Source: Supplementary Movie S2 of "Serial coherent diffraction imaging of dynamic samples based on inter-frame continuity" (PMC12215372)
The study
The authors develop serialCDI, a lens-free method that computes images of a changing sample from a series of laser diffraction patterns, using the similarity between frames as a constraint. They test it on simulations, live swimming euglenids and a moving tissue.

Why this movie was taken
It is the second euglenid experiment, a test with missing data. Live, unlabelled euglenids (species not given; typically 10-40 µm) swim in a thin chamber between cover glasses; no dye is used. 150 patterns of 512 x 512 pixels were recorded, with the centre (about 50 pixels) deliberately overexposed. Left column: serialCDI from the patterns as recorded; middle column: from the same patterns with about 910 central pixels removed. The upper row appears to be amplitude (how much light passes) and the lower row phase (optical delay); the rows are not labelled. The image area is limited by a pinhole. Right: diffraction patterns, not direct images of the sample. A frame number is printed; frame interval and scale bar are not given for this movie.

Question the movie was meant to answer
What do the euglenids look like and do over the recording, and how do the two reconstructions compare?

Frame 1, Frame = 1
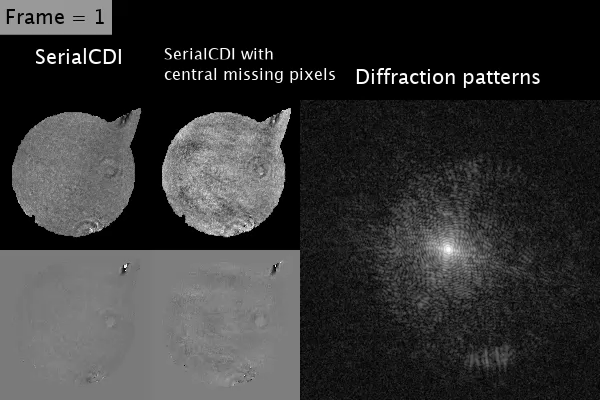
Euglenids are single-celled flagellates that usually swim by beating a flagellum emerging from a pocket at the front of the cell. Beneath the plasma membrane lies the pellicle, interlocking protein strips backed by microtubules; in many species the strips slide past one another, letting the cell bend or round up (PMC3374381). Many species also hold chloroplasts and dense grains of paramylon, their storage glucan. Without dye, contrast comes from these parts absorbing, scattering or delaying light, so the recording can test how cells move and change shape, and whether that survives the loss of the central diffraction data, which carry the coarse, smooth structure.

At the start, most of the pinhole-limited field is open medium, with no whole swimming cell identifiable. A dense body with a strong phase shift sits in the pointed corner of the aperture; it may be part of a euglenid, but no flagellum or pellicle is resolved. At the opposite rim lies a separate speckled, strongly scattering patch, perhaps debris or another cell cut off by the edge. A smaller round, ringed body with a weak phase shift lies well inside the rim, perhaps a rounded cell, a cyst or debris. One frame cannot show whether any of them is moving. All three reappear in the reduced-data reconstruction, but its mottled background, probably from the missing coarse information, should not be read as cell structure.

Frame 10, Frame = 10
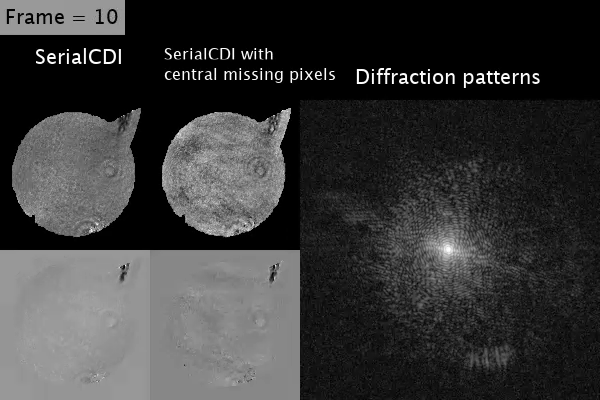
A euglenid is probably entering the field. The dense body in the pointed corner of the aperture reaches progressively farther toward the field centre: its visible length grows by about 40 percent between frames 1 and 10, and the area it covers nearly doubles. Its strong, patchy phase shift fits a cell packed with refractile material such as paramylon or chloroplasts, though neither is resolved. The advance is gradual and in one direction, which suggests swimming or creeping. With the rest of the body hidden, however, elongation by pellicle strip sliding cannot be excluded, and no flagellum is visible.

The round, ringed body and the speckled patch at the opposite rim stay in place, arguing against drift of the whole sample; they may be resting cells or debris stuck to the glass. The reduced-data reconstruction shows the same advance, so the cell's fine, dense contents survive the loss of central data.

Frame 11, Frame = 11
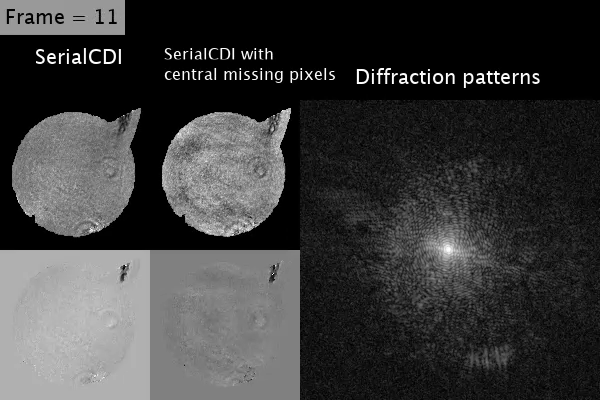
The probable euglenid makes no clear advance over this single frame step. Its dense leading part ends at the same place in the aperture corner, and the two strongly phase-shifting patches inside it keep nearly the same arrangement, so there is no sign of the cell rolling, bending or redistributing its contents. Because the earlier entry was spread over nine frames, one step of it would be barely detectable here, and this frame cannot separate a pause from continued slow swimming or creeping. It does argue against a sudden dart or a rapid pellicle contraction at this moment.

The round, ringed body and the speckled patch at the opposite rim also stay put, as expected of resting cells or debris on the glass. The overall phase level shifts across the whole field, including outside the aperture, so it is a reconstruction offset and not a change in the cells or medium. The reduced-data reconstruction likewise shows the corner body unmoved.

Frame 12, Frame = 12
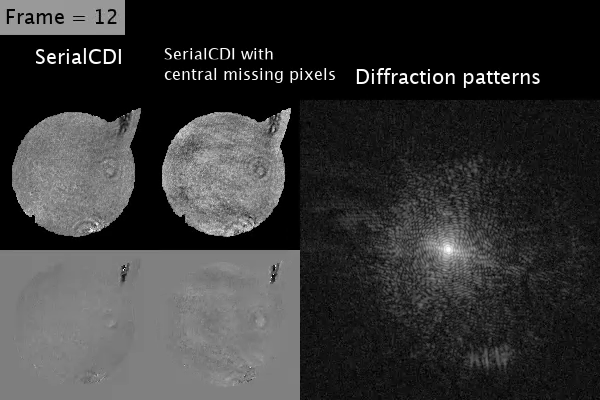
The probable euglenid again holds its position. The tip of its dense leading part lies at essentially the same place in the aperture corner as in frame 11, with at most a faint extension no larger than frame-to-frame flicker. Its two strongly phase-shifting patches keep their order and spacing. A small spot of opposite phase stands out more clearly in the rear patch, but this could be phase wrapping in thick, refractile material, so it is not good evidence that paramylon or chloroplasts have moved. Two steps without a clear advance still fit either a pause or slow creeping, and show no sign of pellicle contraction.

The round, ringed body and the speckled rim patch remain fixed, as expected of resting cells or debris on the glass. The full-data phase background has shifted again as a whole while the objects stay put, supporting the earlier reading of a reconstruction offset. The reduced-data reconstruction likewise shows no movement.

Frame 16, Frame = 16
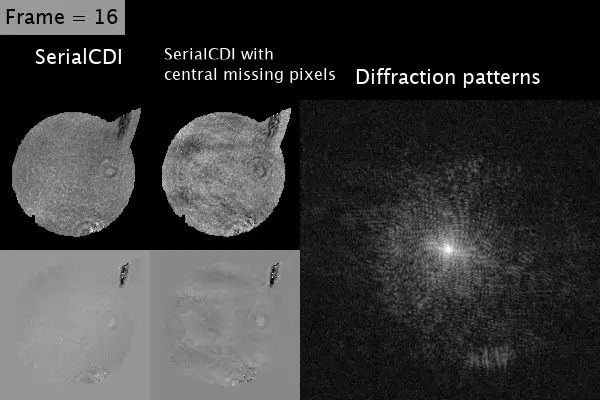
The probable euglenid appears to be creeping into the field again, so the near-stillness of frames 11 and 12 was more likely slow movement than a true stop. Over these four frames its dense leading end extends a little farther from the aperture corner toward the field centre, and the visible part becomes longer and slightly broader. The two phase-shifting patches merge into one continuous body with small opposite-phase spots inside. Probably a thicker, more refractile region of the cell is coming into view, with the spots produced by phase wrapping. Slow rolling or a local pellicle-driven change of shape could also rearrange the contents this way, and the hidden rear prevents a choice. The small, gradual change argues against a rapid dart, and no flagellum is resolved.

The round, ringed body and the speckled rim patch remain in place, so the chamber contents are not drifting together. The reduced-data phase image shows the same lengthening and merging, which supports a real change in the cell.

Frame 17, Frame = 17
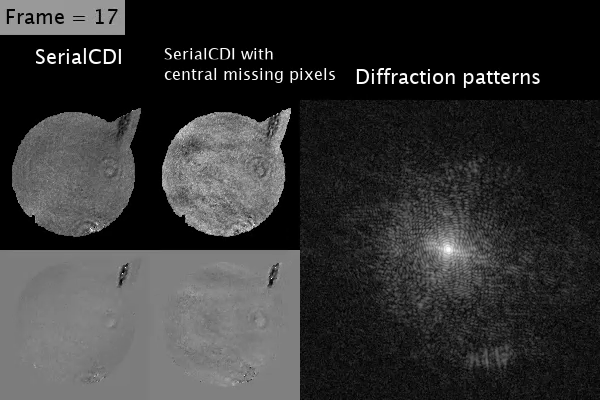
The probable euglenid makes no clear advance in this single step. Its dense leading end reaches about the same distance from the aperture corner, as creeping too slow to register in one frame would predict, though a brief pause cannot be excluded. Its interior does change: of the small opposite-phase spots along the body, the middle one disappears while those toward the rear and in the leading half remain. A spot lost in one frame while the outline holds is easily explained by phase wrapping, with the optical thickness there crossing a threshold after a slight roll or a small shift of refractile contents; it is no evidence of pellicle contraction. The long axis also tilts by a few degrees in both reconstructions. One step cannot show whether that begins a turn or is a passing wobble.

The round, ringed body and the speckled rim patch stay fixed, still consistent with resting cells or debris on the glass. The full-data amplitude and phase backgrounds both darken as a whole, which points to a change in reconstruction level, not to cells absorbing more light.

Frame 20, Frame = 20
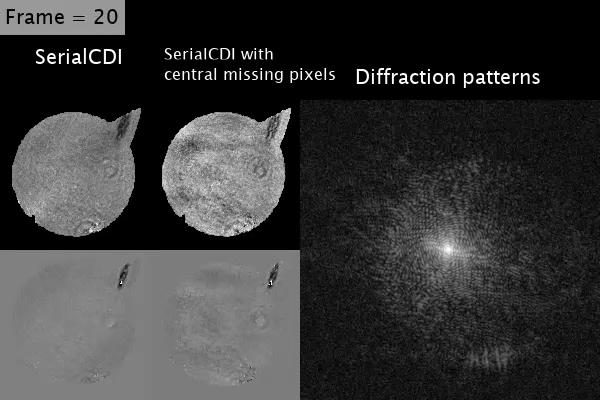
The probable euglenid keeps creeping inward, and its most refractile region now lies nearer its leading end. The tip gains only a little over these three frames, but the internal pattern changes more. At frame 17 opposite-phase spots sat in the rear and middle of the visible body; by frame 18 the strongest lies close to the front, and it stays there through frame 20. The rear is now narrower, so the visible part looks spindle-shaped. If the spots mark phase wrapping, thick or dense material has probably come to lie near the front, through rolling about the long axis, pellicle-driven reshaping or movement of internal grains. Forward travel alone is a poor fit, because the tip moved less than the pattern. The narrow rear could be a tapering cell end or clipping by the aperture edge.

The reduced-data reconstruction shows the same forward spot, supporting a real change. The ringed body and the speckled rim patch stay put.

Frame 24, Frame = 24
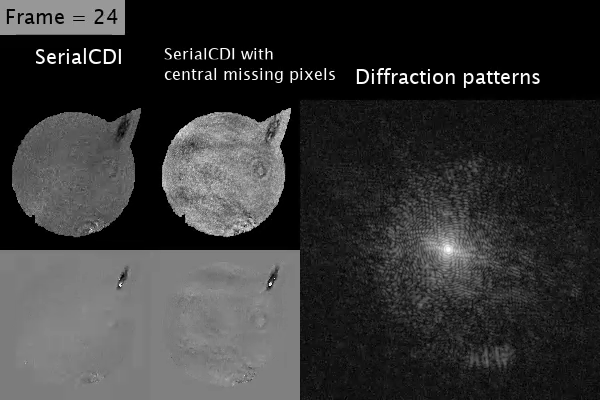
The probable euglenid is now moving in as a whole: its rear leaves the aperture edge while its front still creeps forward. From frame 20 to frame 24 the dense leading tip gains only slightly and the strongly phase-shifting rear withdraws from the edge steadily, by at least as much. The visible length therefore hardly changes, and the back tapers. Two ends travelling the same way favour locomotion over a front merely being pushed out, and favour, without proving, a tapering cell end over clipping by the aperture. The slightly shorter outline in the full-data phase at frame 24 is not shared by the reduced-data image, so it is no sign of pellicle contraction.

The opposite-phase spot stays just behind the tip and grows into a larger patch. If this is phase wrapping, the front has probably become optically thicker, through slight rolling or through grains gathering there. Its persistence makes noise unlikely, and the reduced-data reconstruction shows the same patch. No flagellum is resolved, so the means of propulsion remains unknown.

The ringed body and the speckled rim patch stay put.

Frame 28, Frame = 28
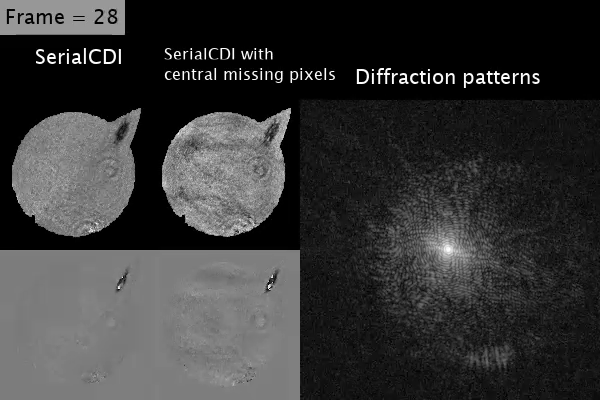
The probable euglenid creeps slightly farther in and begins to turn, its long axis swinging by roughly 5-10 degrees so that its front points less toward the ringed body. Between frames 24 and 28 both ends advance by a similar small distance, so the whole cell is travelling and reorienting with its length unchanged. The strongly phase-shifting body narrows behind into a thin, faint tail, which adds support for a spindle-shaped cell with a tapering rear, although the aperture could still hide part of it.

The main opposite-phase patch stays in the front half. It shrinks at frame 25 and then recovers, more clearly in the reduced-data image, and smaller spots come and go near mid-body from frame 26. Slow rolling, shifting grains or slight pellicle reshaping could each change the optical thickness this way.

The ringed body stays put; its clearer outline in the full-data amplitude image probably reflects reconstruction quality, since the reduced-data image shows it nearly unchanged. The speckled rim patch is also stationary.

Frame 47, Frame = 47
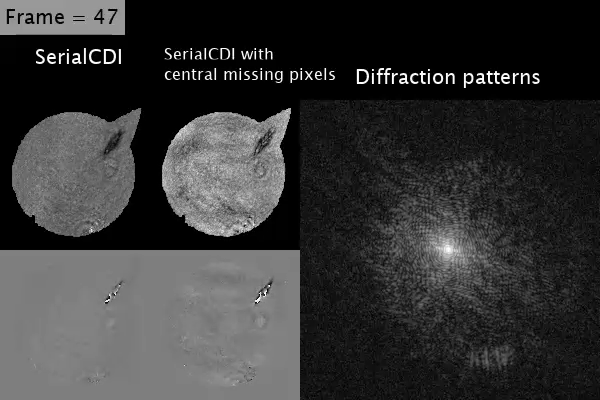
The euglenid has now brought essentially its whole body into the field, and both ends taper. A clear gap of medium separates its rear from the aperture corner, so the narrow rear is a real cell end. Between frames 28 and 47 the leading tip travels steadily by about half the visible body length. The long axis swings a further 7-10 degrees, until about frame 38-40, then holds that heading with only a slight return by frame 47.

On top of this the cell wobbles: its axis rocks about 2 degrees to each side roughly every 3.3 frames, while the ringed body and the speckled patch do not. The pivot lies behind mid-body, so the front swings more than the rear, as expected of a cell pulled and yawed by a flagellum beating at its front. Sparse sampling could hide a faster beat, and no flagellum is resolved, but the rhythm favours swimming over passive drift or surface creeping.

The rear advances too, so this is locomotion. The visible body lengthens slightly, through pellicle sliding, less tilt or thin ends becoming detectable. Opposite-phase patches break into a chain of smaller spots, probably because rolling or grain movement changes the optical thickness.

The tip nears the ringed body, which stays fixed. The reduced-data reconstruction shows the same movement.

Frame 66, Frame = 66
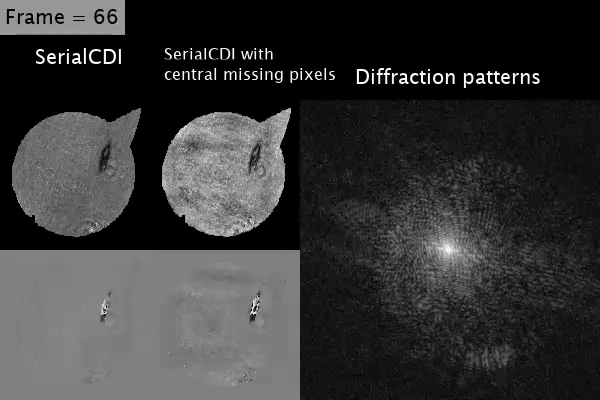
The euglenid is now turning as it swims or creeps, ending the steady heading it held earlier. Between frames 47 and 66 both ends advance by about half a body length or slightly more, while the long axis swings gradually by roughly 20-25 degrees. The raw diffraction supports this: its broad streak, expected perpendicular to an elongated cell, rotates too. The body stays spindle-shaped with little change in length, so the cell reorients almost as a unit, with no obvious bend or pellicle contraction. Asymmetric flagellar thrust or drag against the glass could steer it, but no flagellum is resolved.

The opposite-phase spots partly merge along the middle, and a darker margin surrounds a paler interior in amplitude. Probably the optical thickness seen along the beam is changing, perhaps through rolling or grain movement.

The cell comes alongside the ringed body without displacing it. Its turn swings the front toward that side, so obvious avoidance is not supported. The reduced-data reconstruction shows the same turn.

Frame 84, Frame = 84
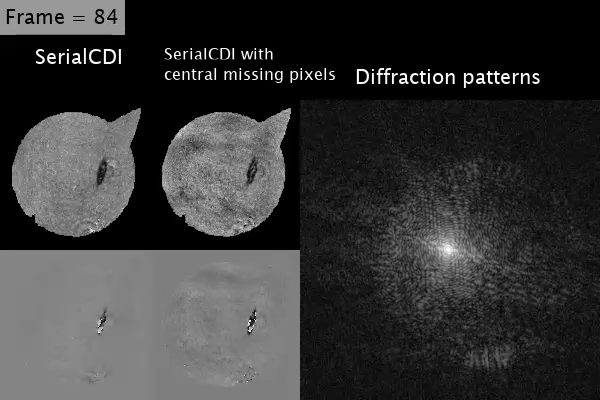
The euglenid keeps moving and reverses its turn. Between frames 66 and 84 its front advances by a little under half a body length. The long axis holds nearly the same angle until about frame 78, then swings back by 6-8 degrees, carrying the front away from the ringed body. The fast side-to-side wobble of about 2 degrees continues throughout, as expected if a flagellum is still beating. The spindle looks about a tenth shorter by frame 84, its rear having gained on its front, but not wider. Strong pellicle contraction should broaden the cell, so a slight tilt out of the image plane or a rear too faint to detect explains this at least as well.

The paler interior fills in. The opposite-phase spots keep rearranging, but gradually: successive frames resemble each other and the likeness fades over about five frames. Slow rolling or drifting grains would look like this; neither is proven.

The ringed body loses its clean outline as the cell passes, yet its weak disc stays in its earlier place in the reduced-data phase image. Overlapping diffraction fringes are therefore the likelier cause of the distortion, and no push by the swimmer is shown. The speckled rim patch stays put.

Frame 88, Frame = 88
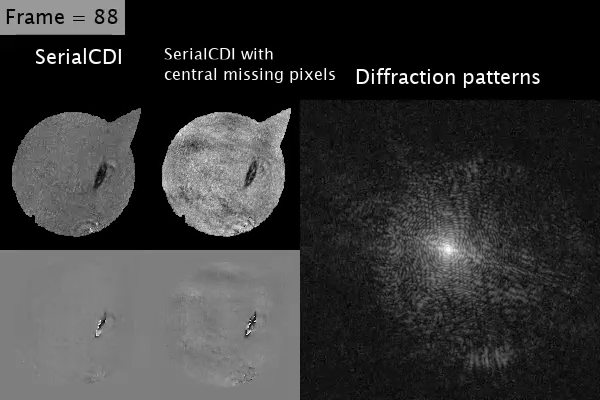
The euglenid swims or creeps on and continues the turn it began a few frames earlier, with its front swinging a further 4-7 degrees away from the ringed body. That is opposite to its turn on the approach. Both ends advance only a little between frames 84 and 88, while the spindle keeps its length and shows no clear bend, so the whole cell is reorienting and pellicle contraction is not needed. The angle wavers from frame to frame because the regular wobble of about 2 degrees is laid over the slower swing. The raw diffraction streak tilts in the same sense. Uneven flagellar thrust, the cell's own rolling, drag on the glass or contact with the ringed body could cause the turn.

The strongest opposite-phase spots stay toward the front, while the tapered rear shows a more uniform phase shift and may be thinner.

A faint curved line now stands out beside the rear. It is probably the ringed body's margin or an interference fringe; it cannot be identified as a flagellum. The speckled rim patch stays put.

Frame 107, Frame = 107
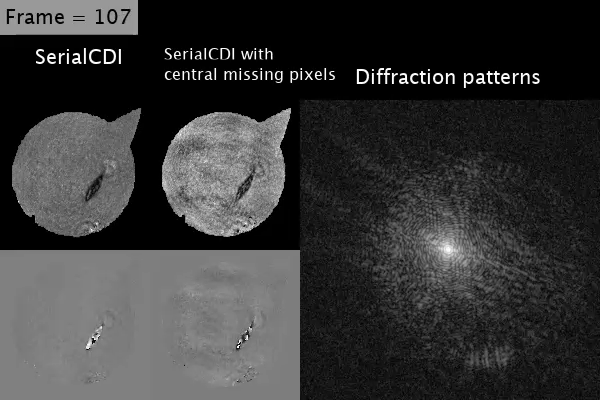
The euglenid goes on turning away from the ringed body and leaves it behind. Its front advances by a little under half a body length while the long axis rotates a further 11-14 degrees, mostly between about frames 94 and 101, and then levels off. The spindle stays nearly straight and the raw diffraction streak tilts the same way, so the whole cell reorients without visible bending. The fast wobble persists. The cell's visible length grows by about a fifth, in both reconstructions, without narrowing clearly. Pellicle sliding at constant volume should thin the cell somewhat, so a body tilting back into the image plane, or its thin rear becoming detectable, is at least as likely.

A dark margin again surrounds a paler interior and opposite-phase spots spread along much of the body, consistent with rolling or grain movement.

The ringed body regains a clear outline as the cell clears it and is not towed along. It does now lie slightly nearer the swimmer's track than before the encounter, by about a fifth of its inner disc's diameter, and its interior looks different. Contact or flow may have nudged or rotated it, though overlapping fringes hide when this happened.

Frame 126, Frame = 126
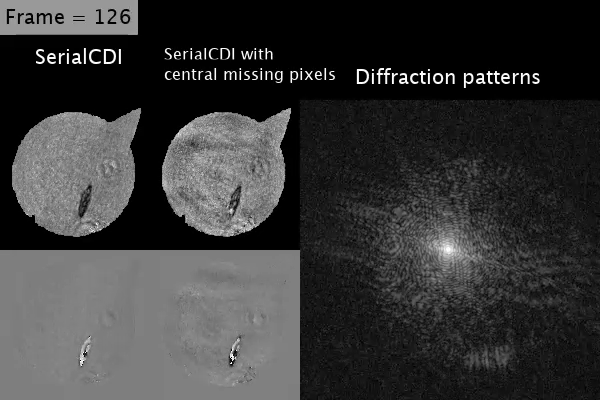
The euglenid turns back again, and its turns now look like a slow rhythm. Both ends advance by about half a body length at a nearly steady pace. The heading holds until about frame 113, then the front swings about 15 degrees toward the speckled rim patch; the raw diffraction streak rotates with it, and the spindle outline is kept. The cell has pointed farthest to the same side near frames 40 and 107, with the opposite extreme near 70, so one cycle takes about 66 frames. In Euglena gracilis, a swimming cell follows a helical path and rolls once per helix turn, and each turn takes many beats, about 24 in a model (PMC8075587). Here about 20 fast wobbles fit in one heading cycle. A helical path seen from the side is therefore the simplest reading, and separate steering decisions are not needed.

By frame 126 the phase patches form a slightly bowed pattern along the body, from a mild bend, rolling or shifting grains. The bright spot near the front in the reduced-data amplitude image lacks a clear full-data counterpart and should not be read as an organelle.

The ringed body stays behind, near its new position, with visible internal structure. The cell's front nears the speckled patch, with no clear contact.

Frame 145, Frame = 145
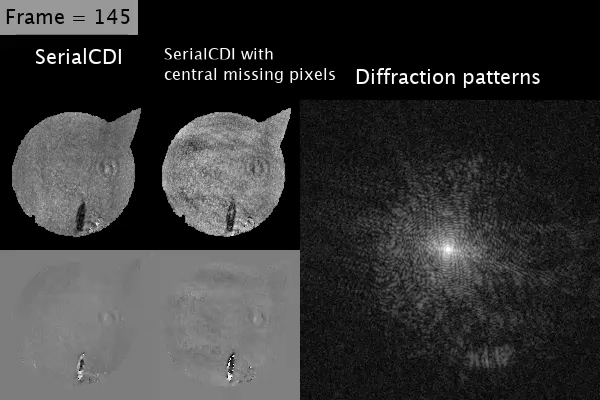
The euglenid keeps creeping and reaches the rim of the field, apparently about to leave it. Its rear advances about half a body length without a pause, while the axis swings perhaps another 10 degrees in the same sense as the last turn. The fainter raw diffraction streak also tilts this way, so whole-cell steering still fits. The rear stays tapered and the body does not round up, giving no sign of a strong pellicle contraction. The front now looks blunter, but the aperture edge or the speckled patch beside it could mask its taper.

Phase spots again break up and shift along the body, consistent with rolling or moving grains. The front now overlaps or borders the near side of the speckled patch, whose remainder is not visibly pushed away; projection cannot show whether they touch. The ringed body stays put. The reduced-data reconstruction shows the same passage, while the full-data background's uneven darkening probably reflects reconstruction, not the medium.

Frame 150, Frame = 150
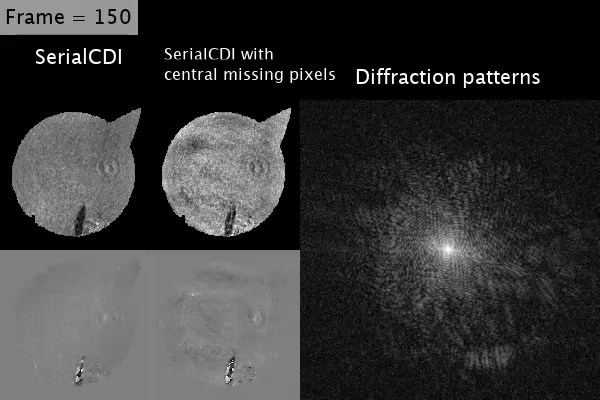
The euglenid is leaving the field without breaking pace. Its tapered rear moves toward the rim by roughly a tenth of a body length in five frames, much the same rate as before, while its front end now meets the aperture edge. The visible body therefore shortens slightly, which clipping explains without any pellicle contraction. The axis shows no net turn beyond the few degrees of its regular wobble. The speckled patch stays put, so the cell does not visibly push it along.

The phase spots regroup into narrower lengthwise bands and a paler interior shows in amplitude, again as rolling or shifting grains would produce.

Across the recording, one spindle-shaped cell crosses the field by steady travel, never visibly rounding up, while its heading swings to and fro about every 66 frames and wobbles about every 3.3 frames. Both rhythms fit a flagellate swimming on a helical path, although the flagellum itself is never resolved. The reduced-data reconstruction preserves the path and outline, but its mottled background limits what can be said about weak structure. The ringed body fades only in the full-data phase, probably a reconstruction effect.

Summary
Many euglenids swim with a flagellum emerging from an anterior pocket and can change shape by sliding the pellicle strips beneath their membrane. Here one probable euglenid enters through the aperture corner (frames 1-28). Its single-frame "pauses" fit slow travel. By frame 47 essentially the whole cell is visible, a spindle tapered at both ends. Between frames 28 and 150 it travels roughly three body lengths, somewhat faster later than during entry. Its heading swings to and fro: away from the ringed body until about frame 40, toward it until about 70, away again until about 107, then toward the speckled rim patch until about 135-140. This is close to two regular cycles of about 66 frames, 11-14 degrees to either side. A faster wobble, about 2 degrees to each side every 3.3 frames, runs throughout. By frame 150 the front meets the aperture edge. The cell never visibly rounds up, and it reorients as a whole. Phase patches inside it keep rearranging, probably through rolling or movement of refractile contents. No flagellum is resolved, but both rhythms favour flagellar swimming on a helical path over surface gliding.

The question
The movie answers this partly. One dense, spindle-shaped cell crosses steadily with rhythmic changes of heading, best shown between frames 28 and 140. Both reconstructions give the same path, outline, headings and even the fast wobble, so these survive removal of the central diffraction data. The raw diffraction streak rotates with the cell over much of the crossing (clearest in frames 41-70 and 101-138) and carries the wobble there too, so neither is invented by the reconstruction. The reduced-data version has a mottled background, so faint structure there is less trustworthy, although it keeps the ringed body at frame 150 while the full-data phase nearly loses it. Species, flagellum, organelles and absolute speed remain unanswered, and a single clear swimmer cannot represent the population.

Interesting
1. Two rhythms, about 20 fast wobbles per slow swing, fit a flagellate that yaws with each beat and gyrates along a helix. Euglena gracilis swims this way, rolling once per helix turn, with about 24 beats per turn in a model that agrees with observation (PMC8075587). A dense swimmer in the authors' Movie S1 also swings regularly, about every 28 frames, so nearby objects are not needed to explain the turns. I am confident of the rhythms, moderately of the helix, and less of the beat, since sparse sampling could alias a faster one. High-speed imaging of the flagellum would test it.

2. The phase patches rearrange while the outline stays spindle-shaped (frames 16-28, 47-107, 150). Rolling is expected on a helical path, yet the patches do not clearly repeat after one heading cycle. Moving paramylon grains or chloroplasts, tilt or phase wrapping could obscure a repeat. The visible length also falls and rises by about a fifth (frames 66-107) without the width changing clearly, which fits tilt better than pellicle contraction. Faster imaging with chlorophyll fluorescence would help.

3. The ringed body ends about a tenth of a swimmer's length closer to the swimmer's track and looks different inside (compare frames 28 and 150, both reconstructions). It held its place until the swimmer came alongside and had shifted by about frame 105. Contact, flow or its own activity could do this. I am fairly confident of the shift, but not of the cause; tracking it with and without passing swimmers, plus a viability stain, would test it.

